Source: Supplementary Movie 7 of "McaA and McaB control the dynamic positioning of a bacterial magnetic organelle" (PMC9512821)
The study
The authors work on the magnetotactic bacterium Magnetospirillum magneticum AMB-1. Its magnetosomes are membrane compartments holding magnetic crystals, arranged in chains. They delete genes from a genomic region called the magnetotaxis islet and test what the genes do in magnetosome arrangement.

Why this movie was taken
It belongs to a live-imaging set comparing wild type with deletion strains around cell division. This one shows a ΔmcaA cell (mcaA deleted) expressing Mms6-GFP (green), a marker for crystal-containing magnetosomes. Left panel, "Merged": GFP over bright field (grey). Right panel, "GFP": GFP alone. Imaging was by inclined-laser (HILO) fluorescence microscopy at 28 °C under a gellan gum pad; in this set, cells were rotated to lie vertically for analysis. The clock (hours:minutes) runs from −00:42 to 03:00 over 75 frames, about 3 min per frame; the movie legend says 1 min, while the methods say 2 or 3 min. What time zero marks is not stated. No scale bar is given.

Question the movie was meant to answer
Where is the magnetosome signal in a cell lacking mcaA, and does its position change, or not, over the period around cell division?

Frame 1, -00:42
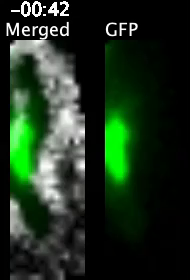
Magnetospirillum magneticum AMB-1 is a helical bacterium that aligns with magnetic fields using magnetosomes, pockets of inner membrane in which magnetite crystals grow. In other work, the actin-like MamK filaments and their partners organise these compartments into a chain along the cell's inner curve. Wild-type AMB-1 typically spreads its crystal-bearing magnetosomes along much of the cell length, with crystal-free compartments between them. Division must then share the chain between daughters. Here mcaA is missing, so the movie asks where crystal-containing magnetosomes sit without McaA, and whether they hold position or are relocated as the cell divides.

At this point the mutant has gathered its Mms6-GFP-marked magnetosomes into one continuous cluster near midcell, covering roughly the middle third of the wavy, dark cell body and leaving both ends without bright signal. The cluster seems to lie toward the concave side of the central bend, although the cropped edge and blur make this uncertain. The signal is too saturated to resolve single magnetosomes or small gaps. The faint haze along the body may be Mms6-GFP not concentrated in the cluster, or out-of-focus light. I see no clear constriction, so the cell is probably still undivided, with its cluster where a septum would be expected to form and cut through it.

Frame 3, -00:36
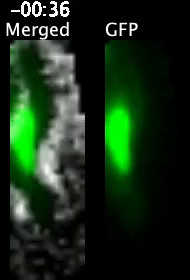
The mutant keeps its crystal-bearing magnetosomes together and in place over these six minutes. The whole cell drifts slightly on its long axis and sideways under the pad, and the Mms6-GFP cluster travels with it, keeping about the same length and the same distance from the lower pole; the upper end is too close to the cropped edge to use. The shift is therefore movement of the cell, not transport of magnetosomes inside it. Such cohesion would fit compartments held to one another and to the inner membrane or MamK filaments, though magnetic attraction between crystals could also help; this movie cannot separate these.

With more of the cell in view, the cluster seems to run from the inner side of the upper bend toward the opposite flank at the next bend. That suggests a fairly straight path through the helical body, refining my earlier single-bend description. I see neither a constriction nor a gap in the cluster, and six minutes is probably a small part of the division cycle.

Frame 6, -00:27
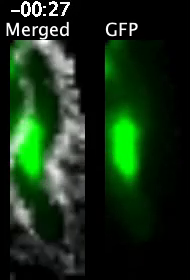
The mutant still holds its crystal-bearing magnetosomes as one group near midcell, with no sign of splitting or moving toward a pole over these nine minutes. The cell keeps drifting sideways and along its axis, and the Mms6-GFP cluster goes with it, so something probably anchors the group to the cell rather than leaving it free in the cytoplasm. The cluster looks slightly shorter and blunter, but tilt, focus and its emergence from the cropped edge could explain that without compaction.

The lower end of the cell is rounded and the upper end just about fits in view, and the cluster's centre lies close to halfway between them. The body still shows no clear constriction. The weak signal entering beside the upper half lies beyond the cell's bright border and probably belongs to a neighbour, not to magnetosomes leaving this cluster.

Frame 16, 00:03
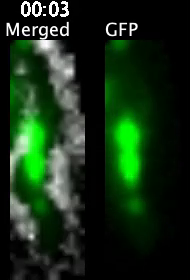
The mutant still keeps most of its crystal-bearing magnetosomes in one midcell group, but that group is no longer the whole array. By −00:21 a faint Mms6-GFP spot has appeared just beyond the cluster, toward the lower pole. It then stays at nearly the same distance while the cell drifts, so it is not travelling steadily toward the pole. It is probably one or a few magnetosomes inside this cell. They may have detached quickly, an existing compartment may have gained Mms6 as its crystal formed, or a slight roll of the cell may have brought them into focus.

At 00:03 the main cluster also looks narrower and waisted, with two joined lobes. This could be a weak point between two subgroups, perhaps an early step in sharing the chain, but a change in tilt or focus could look similar. The lobes remain connected and the cell body shows no clear septal constriction, so division of the cluster is not yet established.

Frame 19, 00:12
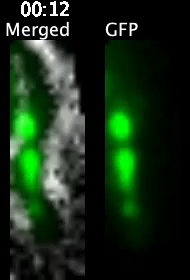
The mutant is now dividing its crystal-bearing magnetosomes into two groups. The waist of the Mms6-GFP cluster thins steadily from 00:03, and by 00:12 a dim gap separates a rounded upper group from a tapering lower one. This progressive opening supports the waist as a real weak point. The lower group and the faint spot beyond it keep nearly the same spacing while the upper group moves away from both, so the groups are truly separating, not merely losing signal between them.

In related magnetotactic bacteria, the division machinery splits the chain at midcell against magnetic attraction, and MamK helps position the halves. Septation, movement along MamK or wall growth could each contribute here, but a roll of the helical cell could exaggerate the gap. The body narrows little, if at all, at the gap, so a septum remains a guess. Weak signal between the groups may be blur or a few linking magnetosomes.

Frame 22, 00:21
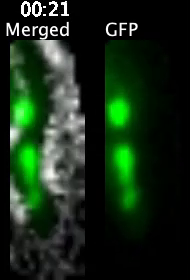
The mutant's two magnetosome groups are now clearly apart, and the separation has sped up. The gap widens only a little between frames up to 00:18, then grows by roughly two-thirds in one step by 00:21 as the upper Mms6-GFP group shifts away while the top of the lower group barely moves. The cluster has been shared almost evenly: the two groups cover nearly equal areas, although saturation hides their true content. In the related MSR-1, chains are likewise split with high accuracy, which depends on MamK dynamics (PMC5059902).

A release of remaining links, followed by magnetic attraction or MamK-based repositioning within each half, could produce such a step. However, in this same frame the faint spot brightens and touches the tapering tail of the lower group, so a roll or refocus of the helical cell probably exaggerates the change, and I would not read that contact as magnetosomes joining the group. The dark body still runs through the gap without a clear septum, so I cannot yet say the cell itself has divided.

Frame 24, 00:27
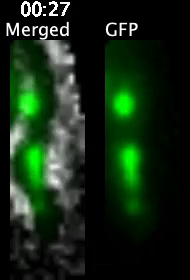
The mutant keeps pulling its two magnetosome groups apart, now gradually. Over these six minutes the upper Mms6-GFP group moves away in two small shifts while the top of the lower group stays about level, so the gap widens by roughly half. Since the gap persists and grows, the separation is real. AMB-1 takes 6 to 10 hours to double under this kind of imaging (PMC5550748), so ordinary wall growth is probably too slow to explain this. Transport along MamK or bending of the cell at a forming division site would fit better. The upper group also looks rounder, perhaps because its crystals attract one another into a compact cluster, though an end-on tilt would look similar.

The faint lower spot dims and again lies apart from the tapering tail, so its contact with the group at 00:21 was brief, probably a roll or refocus. The dark body still spans the gap without a clear septum. The cropped upper end hides whether the upper group is nearing its pole.

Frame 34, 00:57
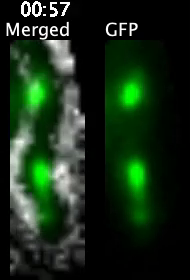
The mutant keeps separating its two magnetosome groups, now slowly and from both sides: the gap between them nearly doubles in 30 minutes without another large jump. The upper Mms6-GFP group still moves away, and the lower one now shifts too. It gains on its blurred pole, which moves less than half as far, so its distance to that pole shrinks by about a tenth. Growth at a future division site would push group and pole together, so the lower group is being repositioned within the cell, toward the middle of the half it occupies, perhaps along MamK. Wild-type AMB-1 keeps its magnetosomes static through the cell cycle (PMC5550748), whereas the related MSR-1 moves its split chain toward the centres of the future daughters, mostly before cytokinesis ends (PMC5059902). Without McaA, this cell resembles the second pattern.

The lower group's bright core also becomes shorter and rounder, which would fit magnetic compaction, although tilt could mimic this. Its faint spot travels with it. The tail between them fills in from about 00:33 to 00:42, then dims again, so this link is variable rather than a lasting merger. The body is narrower between the groups than beside them, but this is no deeper on average than earlier in the interval and follows a bend, so it does not establish division.

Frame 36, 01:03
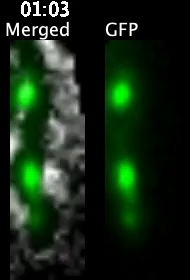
The mutant holds its two magnetosome groups nearly the same distance apart over these six minutes. Both Mms6-GFP groups shift sideways together with the dark body, so this is drift of the cell rather than transport inside it. The small changes in spacing are no larger than the flicker between frames, and slow separation could easily be hidden at this interval. Each group stays compact, and the faint spot keeps its place between the lower group and its pole. That fits compartments still held to the cell, probably by the membrane or MamK, with magnetic attraction helping each group stay together.

The body between the groups shows no further narrowing at 01:00 and 01:03. The magnetosomes have therefore been parted well before any septum is visible here, although this bright-field contrast could miss a shallow one.

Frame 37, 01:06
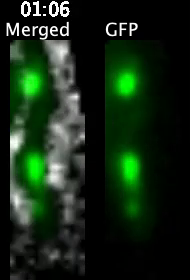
The mutant holds its two magnetosome groups at the same spacing over these three minutes. Both Mms6-GFP groups move along the cell axis and slightly sideways by nearly equal amounts, and the bends of the dark body and the blurred lower pole shift the same way. The whole cell has therefore slid under the pad, without visible transport of magnetosomes inside it. That the groups keep station through a sizeable shift strengthens the case that each is held to the cell, probably through the inner membrane or MamK, even without McaA.

The upper group looks a little rounder, and the faint spot sits slightly nearer the lower group, but both differences are within the earlier flicker and could come from a small roll of the helical body. The body still runs unbroken between the groups with no clear septum, so separation of the magnetosomes continues to precede any division I can see.

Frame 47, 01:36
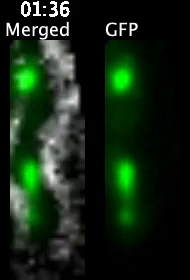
The mutant moves its two magnetosome groups further apart after a pause. Their spacing holds within flicker until 01:21, widens by about a tenth by 01:27, then changes little more. The lower Mms6-GFP group makes most of this move, with a smaller opposite shift of the upper group. The faint spot keeps its distance from the lower group, so those magnetosomes probably travel as one set, on the same membrane or MamK track; the tail joining them at 01:21 is transient.

The lower pole shifts the same way as its group, by about two-thirds as much, so the lower group barely gains on it. This differs from the early separation, when the group clearly approached its pole. Most of the new distance therefore opens between the groups, as elongation of the cell there would produce, although a slight straightening or slide of the helical body could contribute, and the pole's edge is vague. The body still runs unbroken between the groups, without a clear septum.

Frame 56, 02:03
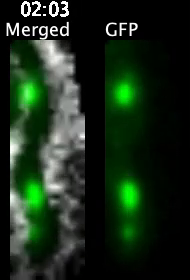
The mutant keeps its two magnetosome groups apart, with only a small further separation. Their spacing is steady until 01:45, gains a few percent by 01:48, holds to 02:00, then widens slightly again at 02:03, when the whole cell also slides toward its lower end. The groups largely keep station through that slide, so most of their apparent motion is still drift of the cell.

Across the interval the lower Mms6-GFP group ends a little nearer the faint spot, while the distance from upper group to spot grows by only a few percent. The gain is therefore shared: elongation between the groups could carry lower group and spot away together, and the lower group probably also shifts slightly within its half. Repositioning along MamK or magnetic attraction toward the spot could do this, but so could roll or uneven brightness along the group. The group and spot thus do not behave as one fully rigid set.

The body still runs unbroken through the gap, with no clear septum, so separated groups still share one visible cell body.

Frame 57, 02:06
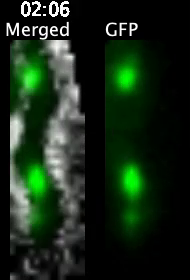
The mutant holds its two magnetosome groups in place inside the cell over these three minutes, while the whole cell slides back toward its upper end, reversing the slide at 02:03. Both Mms6-GFP groups, the faint spot, the bends of the dark body and the blurred lower pole all shift by nearly the same amount, and the spacing between groups changes by no more than flicker. That the arrangement survives a push in either direction fits magnetosomes held to the cell, probably through the inner membrane or MamK, even without McaA.

The spot is dimmer and lies very slightly farther from the lower group, which may only be roll or focus. It means the approach of group to spot that I read at 02:03 did not continue, so magnetic attraction between them remains a weak guess. The body still spans the gap unbroken. It is narrower midway between the groups than beside them, but this is also where it bends, so the narrowing does not by itself mark a septum.

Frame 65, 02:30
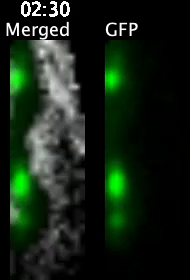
The mutant keeps its two magnetosome groups well apart but makes no lasting further separation over these 24 minutes. Their spacing rises by a little under a tenth by 02:21, then falls back almost to its 02:06 value. Wall growth would not reverse like this, so a roll or slight bending of the helical cell probably explains most of it, although back-and-forth movement along MamK is possible. The lower Mms6-GFP group's centre moves toward the faint spot and its pole and back, while the distance from upper group to spot changes less. A reversible approach of this kind argues against steady magnetic attraction between group and spot.

By 02:30 the whole cell has slipped sideways with both groups and the spot, so the arrangement again travels with the cell. The body stays continuous without a clear septum up to 02:27; at 02:30 its cropped flank prevents a firm judgement.

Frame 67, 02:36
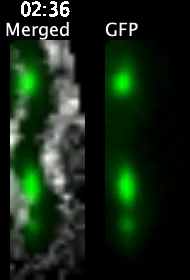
The mutant still holds its two magnetosome groups at an almost constant spacing, with the cell body narrowed midway between them. Both Mms6-GFP groups and the faint spot move sideways together by nearly equal amounts, mostly by 02:33, as the cell slides back into view. This again fits magnetosomes held to the cell without McaA. The upper group looks fuller mainly because it is no longer cropped.

With both flanks visible again at 02:36, bright borders press in from both sides about midway between the groups. That is where a septum would be expected if each daughter is to inherit one group. The narrow place is not new, since it already lay between the groups before the cell slid out of view, and single frames flicker too much to show whether it deepens in these six minutes. A helical bend or uneven bright-field contrast could also mimic a waist. Early septation is therefore possible rather than shown, and the body still looks continuous, so the cell has not visibly divided.

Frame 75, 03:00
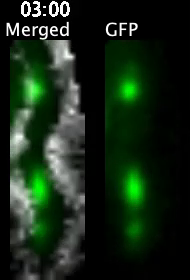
The mutant ends the movie with its crystal-bearing magnetosomes still in two separate groups within one visibly continuous cell. The groups gain no further distance: their spacing falls by a few percent by 02:45, wavers, then dips slightly again at 03:00, mostly because the upper Mms6-GFP group shifts toward the lower one. At 03:00 the faint spot also shifts away from the lower group as the whole cell slides sideways. Roll or bending of the helical body probably explains these small changes better than renewed transport along MamK.

The narrow place between the groups persists to the end. It flickers from frame to frame, but on average over this interval it is about a quarter narrower than soon after the groups parted, while the body beside it has stayed about as wide. That would fit slow constriction at a division site lying between the two groups. The change is close to the resolution and the place lies on a bend, so it is no proof of a septum. Without McaA, then, the midcell cluster was split and its halves moved apart early, then stood in the two halves of the cell with only a slower, smaller gain in spacing and no visible completion of division.

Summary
AMB-1 builds magnetosomes from inner membrane and, in other work, arranges them along MamK filaments; division must share them between daughters. From −00:42, this ΔmcaA cell held its Mms6-GFP-marked magnetosomes in one continuous cluster near midcell, with a faint extra spot visible below it by −00:21. The cluster looked waisted at 00:03 and was two groups of nearly equal area by 00:12. These parted quickly, with a step at 00:21, and their spacing doubled by 01:03. During that time the lower group moved measurably closer to its pole, so it was repositioned inside the cell. Afterwards it kept its distance from that pole, while the spacing grew by about a quarter more up to 02:03 and was slightly smaller at 03:00. The groups travelled with the cell whenever it slid, which suggests they are held to it, probably by membrane or MamK. The early separation adds about a fifth of a cell length in 45 minutes, too fast for wall growth alone in a cell that doubles in 6 to 10 hours (PMC5550748); the later gain could be largely elongation. The body between the groups became gradually narrower, but a finished septum is not shown.

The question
Without McaA, the magnetosome signal begins as one continuous midcell cluster (−00:42), and its position does change. It splits (00:03 to 00:12), and its halves move apart to either side of midcell (01:03), where they remain to 03:00. The lower group ends near the middle of the half-cell it occupies; the upper end is cropped, so I cannot confirm this for the upper group. In the wild-type movie of the same set, two groups are already separate and keep nearly the same spacing for hours; their main abrupt change comes when the cell body itself kinks between them at 00:03 to 00:06. This fits earlier work in which wild-type AMB-1 magnetosomes stay static through division (PMC5550748), whereas in MSR-1 split chains move to the centres of the future daughters (PMC5059902). The mutant therefore behaves more like MSR-1, whose single midcell chain it also shares (PMC13170167). The relation to division remains partly open: time zero is undefined, and this cell shows no kink as abrupt as the wild type's. These are single cells, so the contrast is suggestive.

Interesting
1. The cluster splits in the first minutes after time zero here, and also in the ΔmcaB and ΔMIS movies, while the wild-type cell kinks at the same clock time. Time zero probably marks the start of a division event, so splitting may accompany septation that bright field cannot resolve here, rather than precede it. I have moderate confidence. Imaging Mms6-GFP with labelled FtsZ and a membrane dye would test this, as would blocking FtsZ.

2. The faint spot stays separate beyond the lower group almost throughout. It could be a few magnetosomes on a gapped chain, or compartments with newly forming crystals. Its persistence is fairly certain, its identity is not. Correlative electron tomography would show its crystals; photobleaching it would show whether it gains new Mms6.

3. The groups and spot stay nearly in line while the helical body bends around them, for example at 03:00. A straight MamK track or magnetic alignment could keep this line after splitting. In other work, bleached MamK-GFP marks moved in more ΔmcaA than wild-type cells (PMC13170167), so a moving filament is a plausible carrier. I have low to moderate confidence, since this is a projection. Three-dimensional imaging with labelled MamK, in cells with and without MamK and in cells grown without iron to prevent crystals (using a crystal-independent marker such as MamI), would separate these.

